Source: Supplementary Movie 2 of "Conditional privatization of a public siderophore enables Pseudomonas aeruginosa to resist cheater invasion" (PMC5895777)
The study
The authors film single cells of the bacterium Pseudomonas aeruginosa under stress (violet light or antibiotics) and follow pyoverdine, a naturally fluorescent iron-scavenging molecule that the cells make, together with reactive oxygen species (ROS) and cell damage.

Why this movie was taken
It is part of the basic description of the response to light. Cells, probably wild type (the movie's description does not name the strain), sit in a flow cell in minimal medium at 30 °C and are illuminated with a 405 nm laser as the stress; the power for this movie is missing from the description. The medium contains H2DCFDA, a dye that reports ROS. Imaging is by spinning-disc confocal, 100x objective. In the paper's figures bright-field is gray, pyoverdine blue and H2DCFDA bluish green; the colour key of this movie is not given. The first frame shows bright-field with colour; the last has a black background, for a reason not stated. One panel. Red printed clock, last frame 00:07:40; about 10 s per frame if it starts at zero. Scale bar 2 µm.

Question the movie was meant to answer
Does the fluorescence in the cells change during violet illumination, and if so when and in which cells?

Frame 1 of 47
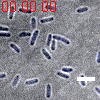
These are *Pseudomonas aeruginosa* rods, about twenty single cells lying scattered on the flow-cell surface. Each is a Gram-negative cell whose two membranes enclose a periplasm. From other work, the pyoverdine precursor is assembled in the cytoplasm and matures into the fluorophore in the periplasm. The siderophore is then secreted, binds ferric iron, which quenches its fluorescence, and returns through the outer-membrane receptor FpvA. Cell-associated signal therefore reflects the balance of synthesis, export, uptake and iron loading.

The 405 nm laser plays two roles: it excites pyoverdine, and it probably stresses cells by exciting endogenous photosensitizers such as porphyrins and flavins, which generate ROS. H2DCFDA enters cells, is trapped when esterases cleave it, and fluoresces once oxidized. The experiment asks whether cells accumulate pyoverdine under this stress, and how that relates in time to oxidation and damage.

At time zero the cells look intact, with smooth, dense rod outlines and no obvious blebbing or lysis. One long, slightly bent rod may be nearing division. Most cells carry only a faint, grainy signal, probably basal pyoverdine, slightly uneven between cells, though weak against the bright-field contrast. No cell shows a clear DCF signal, so strong oxidation is not evident yet.

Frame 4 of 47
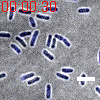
The cells are still mobile 30 s into illumination and probably still energised: several pivot or shift on the glass while their neighbours barely move. One rod of the side-by-side pair swings away and settles beside a neighbouring cell, and another turns stepwise until it lies almost parallel to the rod next to it. Such pivoting suggests attachment near one pole, probably driven by flagella or type IV pili. Powered movement would need proton motive force or ATP, so the membranes are probably still working, but a loosely held rod can also be turned by flow or Brownian motion.

The long bent rod now shows a clearer mid-cell waist and kink, supporting late division, with the daughters still joined.

The presumed pyoverdine signal has grown by roughly one and a half times in several cells but stays uneven, and the rod that swung away remains dim. Sharper focus could explain part of this. If real, the rise is early for new gene expression, so maturation or retention of existing pyoverdine is more plausible. Isolated specks do not persist, and no cell shows sustained DCF signal or lysis.

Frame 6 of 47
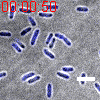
The cells are gaining fluorescence unequally. Over these 20 s the presumed pyoverdine signal strengthens stepwise in many rods, including the long rod at the centre of the cluster and the long bent cell, while one rod beside the central one and another at the field edge stay dark. Such differences between close neighbours, under the same laser, make focus alone a weaker explanation and suggest that cells differ in pyoverdine content or in how they respond. The rise still seems too fast for newly induced synthesis enzymes; maturation of stored precursor, loss of quenching iron or slower export could each produce it, and other violet-excited autofluorescence is not excluded.

Several rods keep pivoting. In the left-hand pair, one cell swings back alongside its neighbour and its far pole blurs, probably because it lifts off the glass while the other pole holds.

The bent cell's waist looks less distinct now, so its division has not visibly advanced. Without sustained DCF signal or lysis, the pyoverdine-channel rise precedes detectable oxidation so far.

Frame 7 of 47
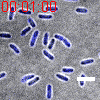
The cells are still exchanging between the glass and the liquid after a minute of violet light. The rod in the left-hand pair whose far pole had blurred is gone, leaving its partner attached, which supports the idea that it was held by one pole and has now let go. Another rod has settled in the open area at the right, where there was none 10 s ago. It could be that cell or a different one. Within the central cluster, one rod swings upright, away from its dim neighbour. Flagellar swimming probably drives these exchanges, although flow could also carry detached cells.

The newcomer already shows signal like that of established cells, so some of this fluorescence may be basal, unless the cell was illuminated while out of focus. Resident cells gain little further signal, and the dim rods stay dim.

The bent cell's waist is distinct again, so its earlier fading was probably focus. Its daughters remain joined, and DCF signal and lysis are still absent.

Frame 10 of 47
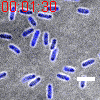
The cells are now accumulating the presumed pyoverdine signal across most of the population, with heterogeneity intact. From 1:00 to 1:30 the long central rod rises most obviously and more evenly along its length. Even the dim rod beside the cluster gains some patchy signal, so it is a weak or late responder rather than a non-responder, while the rod at the left edge remains among the darkest. At 90 s, maturation or retention of existing molecules still seems likelier than newly made synthesis enzymes. Photochemical changes in other fluorophores are not excluded.

Attachment is still being lost. The bent dividing cell keeps its waist through 1:20, then is gone at 1:30. Whether its daughters separated or left joined is not seen. The rod below swings upright while its lower pole stays near its former place, and its raised pole blurs; tilting may exaggerate its brightness. Such motion suggests cells remain energised, though flow could contribute. Neither distinct DCF signal nor lysis is evident.

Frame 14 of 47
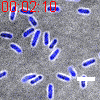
The cells keep gaining the presumed pyoverdine signal, now mainly in rods that lagged. Between 1:30 and 2:10 the rod at the far right and the one near the lower edge brighten modestly, and the left-edge rod gains some patchy signal while staying among the darkest. The long central rod changes little, perhaps because its production, export and bleaching are nearing balance, though display saturation could hide a further rise. The rod below the cluster now lies flat and is bright along its whole length, so tilt alone does not explain its signal. A gradual, staggered rise still fits maturation or retention of existing pyoverdine, without excluding other violet-excited fluorophores.

Some cells remain mobile: above the cluster, one rod pivots and is gone by 1:50, and near the right-hand pair another sweeps around roughly one pole, probably by flagella or pili. No cell shows sustained DCF signal or lysis, so detectable oxidation still lags the pyoverdine-channel rise.

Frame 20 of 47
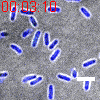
The first cells are passing from gaining to losing the presumed pyoverdine signal, and the long central rod may at the same time be starting to oxidise its H2DCFDA. The central rod holds near its maximum through 3:00, then loses about a fifth by 3:10, when several small points of probable DCF signal appear within its outline. The small rod above it has been falling since about 2:50, and a faint point lies at its edge. Single specks have also appeared outside cells, so the DCF needs to persist. If it does, ROS would be overtaking antioxidant defences such as catalases in the central cell first. Bleaching, export, iron quenching or oxidation of the fluorophore could each lower the presumed pyoverdine.

Elsewhere the lagging rods still gain modestly, including the lower rod of the left-hand pair and the one below the scale bar, which also shifts, so the turn to loss is staggered too.

Most cells probably remain energised: the upper-right rod repeatedly reorients, the left-edge rod swings, and the central rod's left neighbour lifts one pole from 2:20 while the other holds. The left-edge rod's brief brightening accompanies this movement, so it is not clear accumulation. No lysis is evident.

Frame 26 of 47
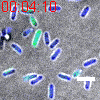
The cells are now crossing into detectable oxidation one at a time, while most lose presumed pyoverdine. The long central rod confirms the earlier hint: its DCF signal spreads from patches at 3:20 to nearly the whole cell by 3:30–3:40 and persists. The small rod above it follows from about 3:40 and is strong by 4:10. The cell by the scale bar, the upper rod of the lower-left pair and others gain weaker patches. Many remain without clear DCF.

This abrupt, staggered onset fits antioxidant defences being overwhelmed at different times. In other work, 400–420 nm light inactivates catalase itself, including in P. aeruginosa (PMC9220836), so the laser could lower the defence as well as raise ROS. Faster dye entry through damaged envelopes or light-driven dye oxidation could contribute.

The presumed pyoverdine falls by about half in the central rod from 3:10, by two thirds in the small rod above it, and by about a quarter in several cells that still lack clear DCF, whereas the far-right rod loses little. The small rod had accumulated appreciable signal earlier and lost much of it before its DCF appeared. Loss therefore usually comes first; leakage, iron quenching, oxidation of the fluorophore or bleaching could explain it.

The lower-left-edge rod keeps pivoting while showing DCF, so oxidation has not visibly stopped its movement. Outlines remain intact, without evident lysis.

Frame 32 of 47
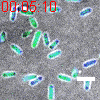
Oxidation is now spreading through most of the population as presumed pyoverdine keeps falling. Between 4:20 and 4:50 the rod left of the scale bar, the bottom rod, the rod below the central cluster and the curved rod left of the cluster go from specks to DCF along most of their length. The cluster's two smaller rods lag and are only patchy by 5:10; the far-right rod stays almost DCF-free and is also among the last to lose presumed pyoverdine. Cells under the same laser therefore differ in when they turn, probably through differences in catalase, photosensitizer or dye content.

The central rod's left neighbour loses its presumed pyoverdine in steps from 4:10 and almost completely between 4:30 and 4:40, while its DCF rises rather than falls. The last step is too sudden for bleaching alone. Release through a damaged outer membrane, with the inner membrane still holding DCF, is plausible, though iron quenching is possible and the cell is tilted. Its outline remains, without visible lysis. The lower-left-edge rod also becomes DCF-dominated by 5:00.

Strongly DCF-positive cells still reorient, including the rod below the cluster at 5:10, so oxidation has not immobilised them all, although flow could contribute.

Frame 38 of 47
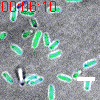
The last cells that had resisted oxidation are now giving way, and one cell that oxidised early has abruptly lost its DCF. The far-right rod gains DCF progressively from about 5:20, the cluster's two smaller rods fill further, and the upper-left rod and the lower rod of the lower-left pair also turn DCF-positive. Antioxidant capacity thus probably delayed oxidation in these cells rather than preventing it. Presumed pyoverdine is by now well below its peak in every tracked resident.

The small rod above the central one, strongly DCF-positive at 5:10, loses most of its signal by 5:30 while its outline persists. Its DCF-bright neighbours keep theirs, so bleaching alone is unlikely; dye leakage through a permeabilised envelope is more plausible, though no lysis is seen. A weak, patchy signal is back by 6:10, so dye may still be entering and oxidising there, and the barrier may not be wholly lost.

A long cell arriving at 5:40 shows almost no fluorescence, then tilts upright. This weakens the earlier idea of substantial basal signal. Another rod, partly behind the clock, settles and gains presumed pyoverdine without clear DCF, perhaps repeating the residents' sequence. The upper-right rod, already DCF-positive, has detached by 5:30.

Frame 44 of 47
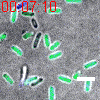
Three cells now lose their DCF together, between 6:40 and 7:00, while neighbours under the same light stay bright. The long central rod, the first to oxidise strongly, is still filled at 6:40, loses most by 6:50 and is nearly dark by 7:00; its presumed pyoverdine had almost gone beforehand. The lower rod of the lower-left pair loses DCF and its remaining presumed pyoverdine, although it oxidised much later. The small rod above the central one had partly refilled with DCF from 6:10 to 6:40, to well over half its earlier level, and now empties a second time.

Sudden leakage of small molecules explains these losses better than bleaching or ROS clearance, since oxidised DCF would not revert. Rod outlines persist, suggesting membrane failure within a still-intact cell wall rather than bursting. Coincidence or a shared trigger could explain the timing.

Loss is not always final. The rod beside the clock drops abruptly by 6:20, then slowly brightens to about half its former DCF by 7:10. Continued dye entry and oxidation in a leaky cell, or partial resealing, could produce such refilling.

Several remaining cells become more DCF-dominated because presumed pyoverdine keeps fading, including the far-right rod. The later arrival behind the clock still shows presumed pyoverdine without clear DCF. The tilted cell keeps swinging about its lower pole, by its own motility or flow.

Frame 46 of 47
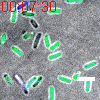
The dye-depleted cells now differ in what follows: the long central rod and the small rod above it stay nearly dark, as expected if their membranes have failed, while two others regain DCF. The rod beside the clock keeps brightening, to about two thirds of its level before the loss, and the depleted rod of the lower-left pair shows weak patches again by 7:30, although it is turning beside a bright partner. Dye entry and oxidation can therefore apparently continue after a sudden loss.

The lower-left-edge rod may be next. It is DCF-positive along most of its length through 7:20, then weaker and patchy at 7:30 with one pole dark. It also shifts, and an earlier dip at 6:20 reversed at once, so a tilt out of focus could explain this.

Two depleted cells still move: the small rod above the central one pivots, and the rod of the lower-left pair turns together with its bright partner as the tilted cell swings past. Flow, contact or Brownian motion could do this, so pivoting alone is not a sign of energised membranes.

The tilted cell's lower pole, now in focus, shows only faint presumed pyoverdine. The late arrival behind the clock stays pyoverdine-positive without clear DCF, consistent with oxidation following accumulated light exposure.

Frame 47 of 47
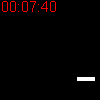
The cells cannot be assessed at 7:40: bright-field and both fluorescence signals vanish together, leaving only the clock and scale bar. Even depleted cells kept their outlines until 7:30, so this is an empty image and not mass lysis or dye loss. Whether the lower-left-edge rod was really losing its dye stays unresolved.

The last readable state is a mostly oxidised population, with DCF filling most rods and little presumed pyoverdine left in them, a few depleted or partly refilled cells, and the late arrival behind the clock still pyoverdine-positive without clear DCF. Over the movie, presumed pyoverdine rose for two to three minutes and then declined in the residents, strong DCF followed from about 3:30 at different times in different cells, and abrupt DCF loss hit some cells later, reversing partly in a few. That order fits an early pyoverdine response, then failing antioxidant defence, then probable membrane damage. Without an unilluminated control or a membrane-integrity dye here, cause and death remain inferences.

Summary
*P. aeruginosa* makes pyoverdine, which matures in the periplasm and is exported to gather iron (PMC6206403). Violet light probably excites endogenous photosensitizers that generate ROS, which antioxidant enzymes such as catalases must remove; 400–420 nm light can itself inactivate catalase (PMC9220836).

At 0:00 the rods carry faint, uneven signal. Presumed pyoverdine rises about fivefold and peaks between about 2:10 and 3:20, starting probably too fast for newly made synthesis enzymes, so maturation, retention or iron loss is more plausible. It then falls in every tracked resident, usually before that cell's DCF appears, to roughly a tenth to a third of peak by 7:30. The long central rod shows the first probable DCF points at 3:10 and nearly fills by 3:30–3:40. Other cells follow one at a time, the laggards by about 5:40, as antioxidant capacity is probably exceeded.

Some cells then lose DCF abruptly: the small rod above the central one by 5:30, the rod beside the clock by 6:20, and the central rod and one of the lower-left pair between 6:40 and 7:00. The small rod partly refills by 6:40, then empties again with those two; the clock rod also partly refills. Outlines persist, suggesting permeabilised membranes inside an intact wall. Several cells pivot, detach or arrive throughout. The image is empty at 7:40.

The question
Yes, fluorescence changes during illumination. The movie answers when and in which cells clearly, but what the signals report and what causes them only partly. Presumed pyoverdine rises in the residents, unequally, for two to three minutes (frames 1, 7, 10, 14), then declines (frames 20, 26, 32). DCF appears later and asynchronously (frames 20, 26, 32), reaching nearly all residents by frame 38. A few cells then lose DCF, some temporarily (frames 38, 44, 46), while a late arrival keeps presumed pyoverdine without clear DCF.

The study's Supplementary Movie 1 shows a similar rise, with no fall up to 4:00, but the powers are not given. Its Supplementary Movie 4, described as lacking pyoverdine accumulation, shows no signal in this channel, which supports the identification. This movie has no unilluminated control, pyoverdine-deficient strain or membrane-integrity dye. Other violet-excited fluorophores, bleaching, light-driven dye oxidation and the cause of damage therefore remain open. Frame 47 gives no cell data.

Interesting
First, the two signals can be lost separately. The central rod's left neighbour loses presumed pyoverdine by 4:40 while its DCF rises and then stays to the end; the central rod loses DCF abruptly only after its pyoverdine has gone. The outer membrane might fail before the inner. Refilling in two cells suggests that the second loss is not always final. In Supplementary Movie 4, one cell already carrying a second stain, probably a membrane-integrity dye, loses DCF while keeping that stain, so DCF loss may be a late step. Confidence is low. Periplasmic and cytoplasmic fluorescent proteins plus propidium iodide would test it.

Second, oxidation order does not follow peak pyoverdine, but it does follow pyoverdine loss: across 16 tracked cells, the earlier a cell lost half its signal, the earlier it became DCF-positive (rank correlation about 0.7). Loss of a protective molecule, a shared oxidative cause, or unequal light dose with bleaching could each produce this. Catalase and pyoverdine mutants, a catalase reporter and many more cells would separate them.

Third, late arrivals lack strong DCF among oxidised residents, and one gains presumed pyoverdine while residents lose it. This suggests that each cell's own light exposure matters more than oxidants in the medium, and that the residents' loss is not a failing laser. Confidence is moderate, with only two such cells. Introducing fresh cells into pre-illuminated medium, with and without light, would test it.

